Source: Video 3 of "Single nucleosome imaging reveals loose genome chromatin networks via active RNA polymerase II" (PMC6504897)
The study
The authors image single nucleosomes in living human cells and track how they move under different transcriptional conditions, including treatment with transcription inhibitors.

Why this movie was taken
It is the drug-treated example, to be compared with a separate movie of an untreated cell. A living RPE-1 cell (hTERT-immortalised human retinal pigment epithelial line) stably expressing histone H2B-HaloTag was treated with α-amanitin, an RNA polymerase II inhibitor, at 100 µg/ml for 2 h. A low dose of TMR HaloTag ligand labels only a small random fraction of H2B, so each separate dot in the nucleus is taken to be one labelled nucleosome; dots can vanish by photobleaching. Single greyscale panel (TMR fluorescence), oblique illumination of a thin layer of the nucleus, 100x objective, 50 ms per frame, 100 frames (about 5 s). No clock or scale bar is visible in the frames supplied.

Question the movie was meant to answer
How do individual nucleosomes behave over a few seconds in a living cell treated with α-amanitin?

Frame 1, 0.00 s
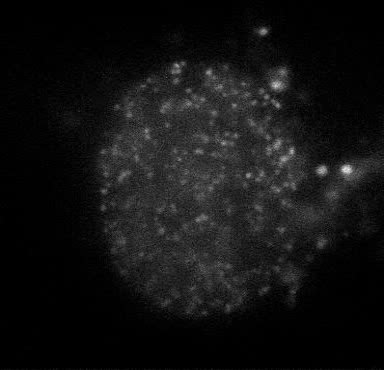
The system is the chromatin of one living RPE-1 nucleus, in which DNA wraps around histone octamers to form nucleosomes strung along a continuous fibre. H2B-HaloTag sits within those octamers, and sparse TMR labelling makes individual nucleosomes visible as scattered dots across the rounded nucleus. The haze between them probably comes from labelled nucleosomes above and below the thin illuminated layer.

In living cells, thermal agitation keeps nucleosomes jiggling, while the fibre, neighbouring chromatin, bound proteins and lamina attachments hold them within small domains. α-Amanitin binds RNA polymerase II, blocks its movement along DNA and, over hours, promotes loss of its largest subunit. The experiment therefore asks what the polymerase contributes: if transcription stirs chromatin, drugged nucleosomes should move less; if engaged polymerases tether it, they should move more.

After 2 h of drug, the nucleus keeps a coherent outline with no sign of fragmentation or gross chromatin collapse, and its nucleosomes are distributed through the interior and along the edge, where several dots stand out, perhaps in lamina-associated chromatin. Bright spots outside the nucleus are probably dye in cytoplasmic vesicles, not nucleosomes. Transcription is not itself reported here, and one frame cannot reveal mobility.

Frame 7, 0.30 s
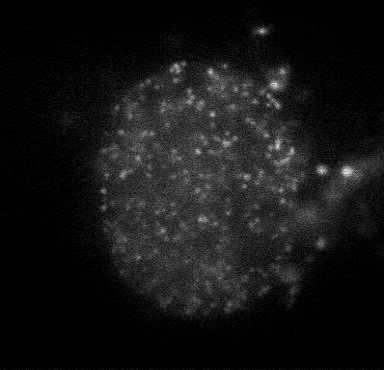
Nucleosomes in the drugged nucleus are jittering locally rather than travelling. Over 0.3 s, many dots shift slightly from frame to frame yet stay among recognisable neighbours, including the cluster at the nuclear rim and several dots near the centre. The nuclear outline barely moves, so uneven shifts between neighbours point to chromatin motion rather than drift of the whole nucleus. This is what thermal agitation should produce in nucleosomes tethered to a fibre: each is pushed around but soon pulled back. The motion therefore persists after 2 h of α-amanitin, though this cell alone cannot show whether the drug increased or reduced it.

Two dots along one edge of the nucleus hold nearly the same positions, whereas some interior groups rearrange more. In other work, lamina attachment makes peripheral chromatin less mobile, which probably applies here. Dots that sharpen or dim may be moving through the thin illuminated layer, overlapping, or changing dye emission, so they do not show histones binding or leaving DNA.

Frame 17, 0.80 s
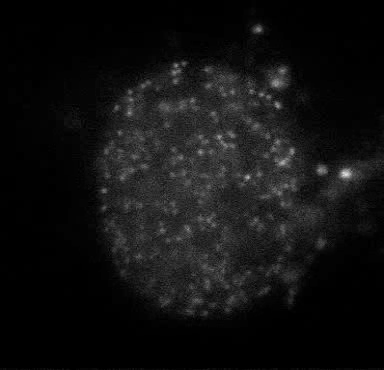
Nucleosomes in the drugged nucleus keep fluctuating inside small territories, and half a second more has not carried the trackable ones away. Near the centre, a crowded group opens into several separate dots without leaving its neighbourhood, and the cluster at the nuclear rim also resolves into distinct dots. Such changes in spacing suggest that nearby nucleosomes move partly independently, as expected if thermal kicks bend a flexible fibre while its connections pull it back, although overlapping or fading dots could contribute. One bright interior dot and the two at the edge of the nucleus noted before barely move, so constraint probably varies from place to place.

Outside the nucleus, two bright spots creep in different directions while the nuclear outline stays put, which fits separate cytoplasmic vesicles rather than drift of the whole cell. Some dots fade, probably through bleaching or leaving the illuminated layer. α-Amanitin has not frozen chromatin, but its effect on mobility still needs the untreated comparison.

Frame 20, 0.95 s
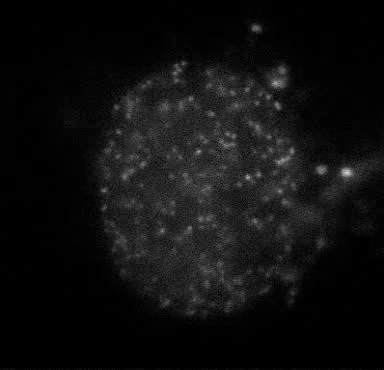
Nucleosomes in the drugged nucleus keep jittering around local positions, and the fastest visible changes occur from one 50 ms exposure to the next. The crowded central group briefly merges into a streak, then separates into a small ring of dots, all within the same neighbourhood. Such quick reshuffling with little net travel fits thermal bending of a fibre whose links and crowded surroundings limit each excursion, although overlap and blinking could also alter the pattern.

The bright interior dot and its close neighbour keep almost the same spacing while this group rearranges, so whole-nucleus drift cannot account for the difference. The rim cluster and the two steady edge dots also hold their places, again suggesting stronger local constraint. Near the edge, another row of dots smears together, probably through motion during the exposure or movement out of the thin layer. No slower, directed chromatin movement has appeared by nearly 1 s.

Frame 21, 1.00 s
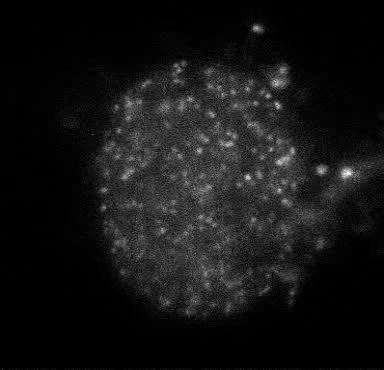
Nucleosomes in the drugged nucleus make another round of small local excursions during this single 50 ms step, with no net travel. The ring near the centre starts to close again: its lower dots merge into a short bar while the upper pair stays above them. The ring's outline was therefore probably one arrangement of partly overlapping nucleosomes rather than a fixed chromatin structure, although some of its members keep their places. The bright interior dot holds its place while its close neighbour stretches, perhaps by moving during the exposure or slipping out of the thin layer.

In living HeLa cells, single nucleosomes move by about 60 nm in 50 ms (PMC5072619), less than the width of one blurred dot, so neighbours can fuse or separate without going far. The rim cluster and the two steady edge dots remain in place. The haze brightens by about a third across the whole nucleus in one exposure, too fast and uniform for a chromatin change, so it is more likely an illumination or display fluctuation.

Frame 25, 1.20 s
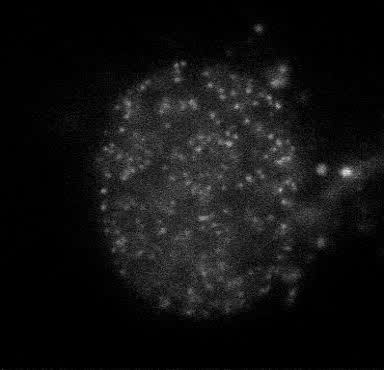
Nucleosomes in the drugged nucleus keep their local neighbours for another 0.2 s while the spacing between them fluctuates. In the central group, the upper pair and the bright dot below it persist through the interval, so the group's outline varies while some of its members hold a recognisable arrangement.

Lower in the interior, a slanted row of dots draws together over several exposures into a short bar. Nearby nucleosomes there probably moved closer as the fibre flexed, although overlap or the loss of one dot could look the same. Near the edge, a distinct dot emerges beside the smeared row, probably by settling into focus.

The bright interior dot dims without leaving its place, so its fading says nothing about mobility. The haze also falls back, supporting a fluctuation in illumination or display rather than chromatin reorganisation. The two edge dots remain constrained.

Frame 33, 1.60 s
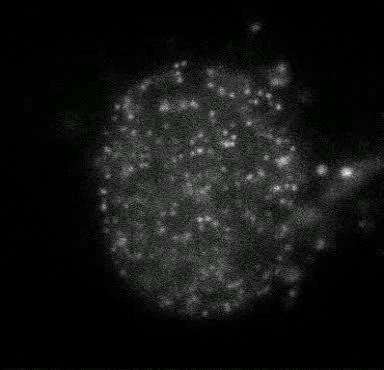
Nucleosomes in the drugged nucleus keep approaching and separating within small neighbourhoods, and this interval shows that such approaches can reverse more than once. The short bar lower in the interior splits into two dots within 50 ms, merges again at about 1.40 s, and is clearly two dots once more from 1.50 to 1.60 s. This weakens the earlier alternative that one dot had been lost, and favours temporary overlap as neighbouring stretches of fibre flexed.

In the central group, the lower dots crowd into an elongated patch around 1.4 s, then open into an upper and a lower pair in the same place. Near one edge, by contrast, several dots give way to a brighter compact patch, where nucleosomes may have converged or come into focus.

The two steady edge dots remain almost fixed, and the rim cluster keeps its place while its members shift slightly. One spot outside the nucleus continues the slow creep it has shown since the start, probably as a vesicle, while chromatin shows no such sustained travel. Confined fluctuation thus persists under α-amanitin, though its amplitude relative to untreated cells cannot be judged here.

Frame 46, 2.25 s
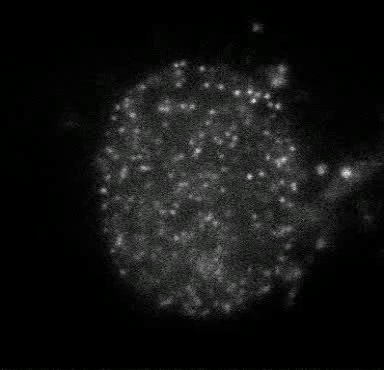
Nucleosomes in the drugged nucleus remain confined, and after another 0.65 s most recognisable groups have changed shape without leaving their territories. The central group stays compact until about 1.9 s, then loosens as its lower pair moves apart and fades. By 2.25 s several dots again occupy that spot, more widely spaced, so the local chromatin probably flexed while some nucleosomes slipped in depth; bleaching of a member is also possible.

The lower interior pair draws together into a bar again and later blurs, so its separation at 1.60 s was only one phase of a recurring fluctuation.

The bright interior dot stays nearly fixed while its neighbour dims and smears at 2.15 to 2.20 s, without disappearing, and is sharp again at 2.25 s in almost the same place. A small excursion during the exposure or in depth would explain this without any dye going dark. Likewise, one of the two steady edge dots dims without moving. The rim cluster sharpens into a row of distinct dots, some shifting slightly while its outermost member stays put, again suggesting uneven local constraint.

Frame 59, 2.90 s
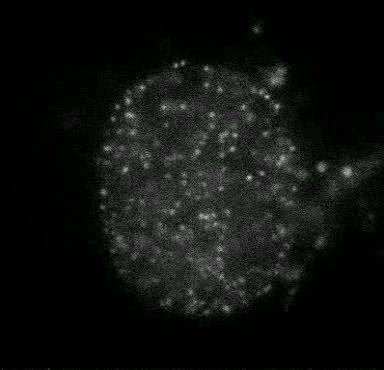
Nucleosomes in the drugged nucleus still fluctuate within local territories at 2.90 s, with no directed travel, but several labelled ones drop out of view. At the rim cluster, one bright dot is lost by 2.35 s and another at 2.40 s. Neither has clearly returned, while the remaining members stay as an arc along the edge. An interior row likewise loses an end member in a single exposure at 2.65 s, and its neighbours remain. Such prompt, one-by-one losses fit bleaching of single dyes or slipping out of the thin layer, more than nucleosomes moving away along the edge or leaving DNA.

The central group, which lies between the rim cluster and the bright interior dot, crowds together, then opens from about 2.65 s as a dot on its lower side sharpens and stands further from the rest. If that is the same nucleosome throughout, local chromatin has some room to spread. Meanwhile, the bright interior dot and the two steady edge dots hold their places, so constraint still appears uneven under α-amanitin.

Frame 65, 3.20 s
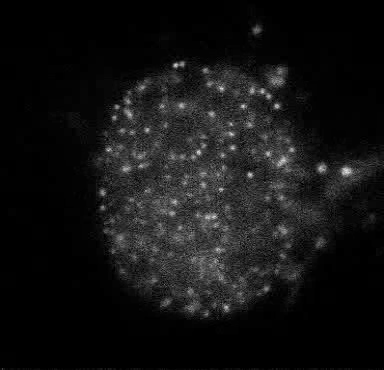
Nucleosomes in the drugged nucleus stay confined over this 0.3 s while neighbours behave differently. In the central group, the two lower members hold nearly the same positions while the upper ones rearrange from a clump into a loose column. That fits flexing fibre anchored unevenly, although one upper dot fades and another appears, so part of the change is probably exchange through the thin layer. The lower interior group keeps a row of three in place, with its end member dimming at 3.15 s and partly recovering by 3.20 s.

At the rim cluster, a dot becomes distinct again at 3.10 s and persists. If it is one of those lost earlier, bleaching cannot explain that loss, but its identity is uncertain. The bright interior dot shifts slightly and then holds, whereas its neighbour fades from 2.95 s and is gone by 3.10 s without returning. The fading over several exposures suggests movement out of the thin layer, though a single dye may also have bleached. No sustained travel appears under α-amanitin.

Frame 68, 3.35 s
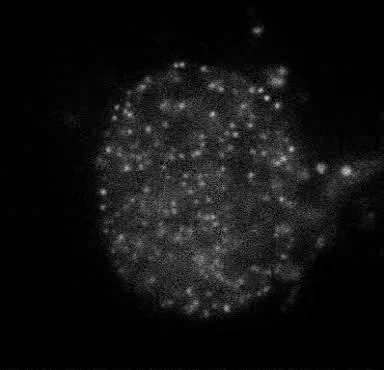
Nucleosomes in the drugged nucleus stay confined, but some neighbours change spacing over several exposures rather than in one jump. An interior pair draws closer at each 50 ms step, while the two middle members of the rim arc move slightly apart and the arc's end members hold. Opposite changes in separate places argue against whole-nucleus drift and fit local bending of tethered chromatin. Both shifts are small and could easily reverse, so they do not show directed motion.

In the central group, the lower members again hold while the upper ones rearrange. The topmost dot fades at 3.25 s and is back near its old place by 3.35 s, probably through blinking or brief movement in depth rather than bleaching. The bright interior dot dims in place, and the two steady edge dots do not move, so constraint still looks uneven under α-amanitin.

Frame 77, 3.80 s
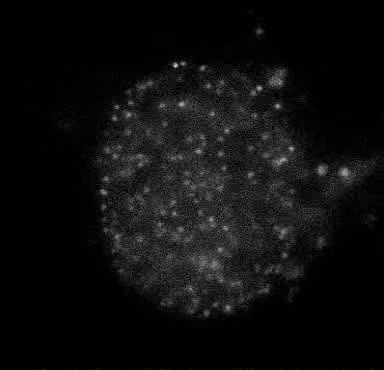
Nucleosomes in the drugged nucleus remain confined, while the labelled population thins locally. In the central group, several upper members vanish by 3.50 s. One dot then appears by 3.60 s and stays nearly fixed, and at 3.65 s one of the two lower members that had held its place since 2.90 s is lost as well, leaving a sparse column. This fits bleaching plus exchange through the thin layer, so I would not read the column as chromatin straightening.

At the rim arc, the two middle members draw closer at 3.40 s, then ease apart again, supporting the earlier view that their separation was reversible bending. One of them dims at 3.70 s and is gone by 3.80 s, while the innermost member drops out and a dot returns near its place, probably through blinking or movement in depth. The outermost member holds throughout.

The bright interior dot also stays put. Outside the nucleus, two probable vesicles end slightly closer together, but the shift is no larger than the nucleosomes' own excursions and says little. The haze falls at 3.80 s, so faint dots may merely be harder to see.

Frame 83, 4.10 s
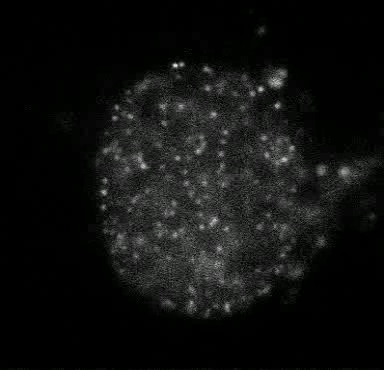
Nucleosomes in the drugged nucleus remain confined to about 4.1 s, and the clearest changes come from individual dots brightening or fading in place. The bright interior dot, now isolated, dims over several exposures from 3.85 s until it is barely detectable by 4.05 s, with no obvious displacement. The gradual loss suggests slipping out of the thin layer, although a single dye can also bleach. Elsewhere, a diffuse interior clump gives way by 3.95 s to a sharp dot at its lower end, which then stays in place, probably one or more nucleosomes that settled into focus.

A short row nearby shrinks to one persistent dot, so its members were lost from view rather than drawn together. By contrast, the group lower in the centre changes shape repeatedly, as expected from overlapping neighbours on a flexing fibre. The two steady edge dots hold throughout. The haze dips again at 4.00 s and recovers by 4.10 s, supporting an illumination or display fluctuation.

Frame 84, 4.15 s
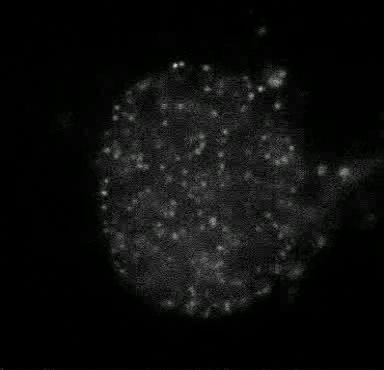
Nucleosomes in the drugged nucleus make one more round of small, local excursions in this single exposure, without net travel. In the interior clump, the sharp dot at its lower end gives way to two dimmer dots side by side, so it was probably two overlapping nucleosomes that have moved apart as the fibre flexed. Lower in the interior, an elongated bright spot becomes compact, through convergence or loss of one member.

At the nuclear edge, one nucleosome of a close pair shifts slightly away while its partner and the two steady edge dots hold, so drift cannot explain it. A hook-shaped group beside the column left by the central group also keeps its arrangement. An isolated interior dot fades in place, but the haze falls across the nucleus too, so bleaching cannot be assumed.

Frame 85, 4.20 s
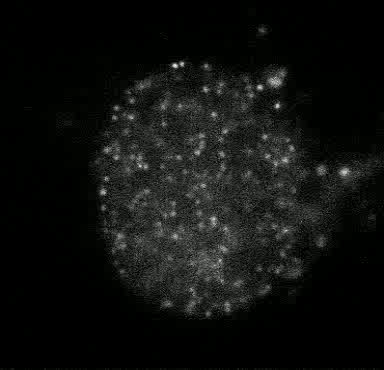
Nucleosomes in the drugged nucleus stay in their local territories through this exposure, and the two-dot separation seen in the interior clump at 4.15 s persists. Both members are now sharper and still side by side, which supports two separate nucleosomes rather than a momentary distortion of one. The hook-shaped central group also keeps its arrangement, and the two steady edge dots hold.

Lower in the interior, one dot shifts slightly sideways and stretches while the bright spot above it stays in place, as expected from local fibre flexing, though a neighbour coming into focus could look the same. Toward one side, another dot nearly vanishes even as the haze brightens across the nucleus, so its loss more likely reflects bleaching, blinking or movement in depth than dimmer illumination. The rise in haze itself reverses the last dip and says nothing about chromatin.

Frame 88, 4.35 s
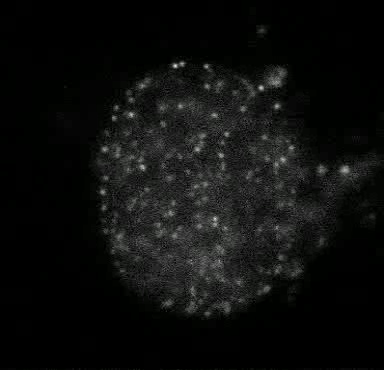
Nucleosomes in the drugged nucleus keep meeting and parting inside their territories. The side-by-side pair in the interior clump, still separate at 4.25 s, gives way by 4.30 s to one brighter dot lying roughly between their old positions, and it stays single at 4.35 s. Its position and brightness favour two nucleosomes drawing back within one blur width as the fibre flexed, though loss of one remains possible.

Lower in the interior, the reverse happens: the compact bright spot stretches, then resolves by 4.35 s into two dots, one above the other. This makes convergence the likelier cause of its compaction at 4.15 s, rather than loss of a member.

The hook-shaped central group stays in place, but its lower end becomes more distinct as the link above it fades. Near the rim arc, a dot sharpens by 4.30 s and persists, probably having moved into the thin layer. The two steady edge dots hold, so confinement under α-amanitin still looks uneven.

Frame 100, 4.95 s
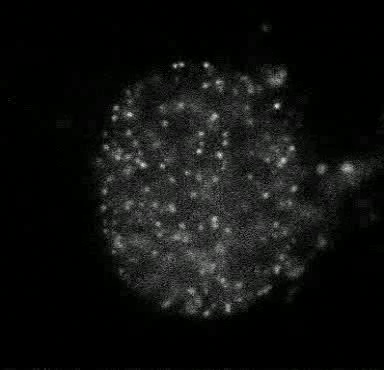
Nucleosomes in the drugged nucleus stay confined to the end of the movie, with nearby stretches of chromatin flexing differently. Near the centre, a slanted row resolves by 4.95 s into three separate dots in a more upright line. The column beside it keeps its upper three members while the lowest fades, so this is probably local bending rather than nuclear drift, though changes in focus may contribute.

Individual dyes also come and go. A bright dot near the edge holds its position and brightness through 4.55 s, then is gone by 4.65 s and does not return, as expected from one-step bleaching. A dot at the old site of the bright interior dot, by contrast, is distinct again by 4.80 s. If it is the same nucleosome, its earlier fading was movement in depth or a dark state, not bleaching. Another interior dot sharpens by 4.75 s and stays put, probably having entered the thin layer or left a dark state. The two steady edge dots hold.

Over 5 s, chromatin under α-amanitin keeps fluctuating without visible directed travel. Whether losing engaged polymerase loosens or stills it requires tracked displacements compared with untreated nuclei.

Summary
In this nucleus, nucleosomes are carried on a continuous chromatin fibre. Thermal agitation probably moves them, while fibre connections, crowding and attachments pull them back. After 2 h of α-amanitin, they fluctuated within small territories for 5 s. From 0.30 s, neighbours shifted by different amounts while the nuclear outline held. Several groups converged and parted reversibly: a lower interior pair was separate at 1.25 s, merged near 1.40 s, was separate again by 1.50 to 1.60 s and later merged once more, and another pair separated at 4.15 s and appeared to rejoin by 4.30 s.

Constraint looked uneven. Two edge dots held from 0.00 to 4.95 s, while interior groups rearranged. The bright interior dot was also steady; it faded by 4.05 s, and a dot was distinct again at its place by 4.80 s. Labelled nucleosomes were lost one by one, notably at the rim arc from 2.35 s and near the edge by 4.65 s, through bleaching, blinking or movement in depth. None travelled visibly in a sustained direction.

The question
The movie answers the question partly. Individual nucleosomes in this α-amanitin-treated cell remain mobile but locally confined: they jitter from one 50 ms exposure to the next and keep to their neighbourhoods for seconds. The persistent edge dots at 0.00, 1.00, 2.90, 4.10 and 4.95 s show confinement best, and the reversible separations at 1.25 to 1.60 and 4.15 to 4.35 s show local motion. Crowding, blinking and depth changes leave many identities uncertain.

The movie alone cannot show whether the drug raises or lowers mobility. Tracked in the same way, however, its dots have a mean-squared displacement about 1.8 times that in the companion movie of an untreated cell (Video 1) over 50 ms, and nearly 3 times over 0.5 s. The difference remains for well-isolated dots and grows with time, so poorer localisation alone is unlikely to explain it. This favours engaged polymerase tethering chromatin over stirring it, in line with tracking studies in which transcription confines nucleosomes (PMC10550241). It is one cell of each kind, so many cells are needed, plus a measure of nascent RNA to show that transcription stopped.

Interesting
Edge nucleosomes are steadier than interior ones on average. Those within about a twentieth of the nuclear width from the edge have roughly half the mean-squared displacement over 0.4 s of those deeper in. Lamina attachment could hold them. I am fairly confident of the contrast, which also appears in the untreated movie and in HeLa cells (PMC5072619), so it is not an effect of the drug. I am not confident of its cause, because some interior dots are also steady. Mapping displacement against distance from a lamin marker, then removing lamin A/C or the lamin B receptor, would test it.

Two neighbouring dots at the upper nuclear edge keep nearly the same spacing from 0.00 to 4.95 s. They could share one compact domain or be separately anchored. Confidence is low for either reading. Two-point correlation of nucleosome displacements, with nuclear drift removed, would separate coupled from independent motion.

Several dots form a long, loose row through the interior at 2.90 s, partly recognisable at 4.10 and 4.95 s. They could lie along a nuclear envelope fold, where chromatin may attach. Confidence is very low, since chance alignment or an imaging artefact could look similar. Labelling lamin in the same cell and taking a z-stack would test this.

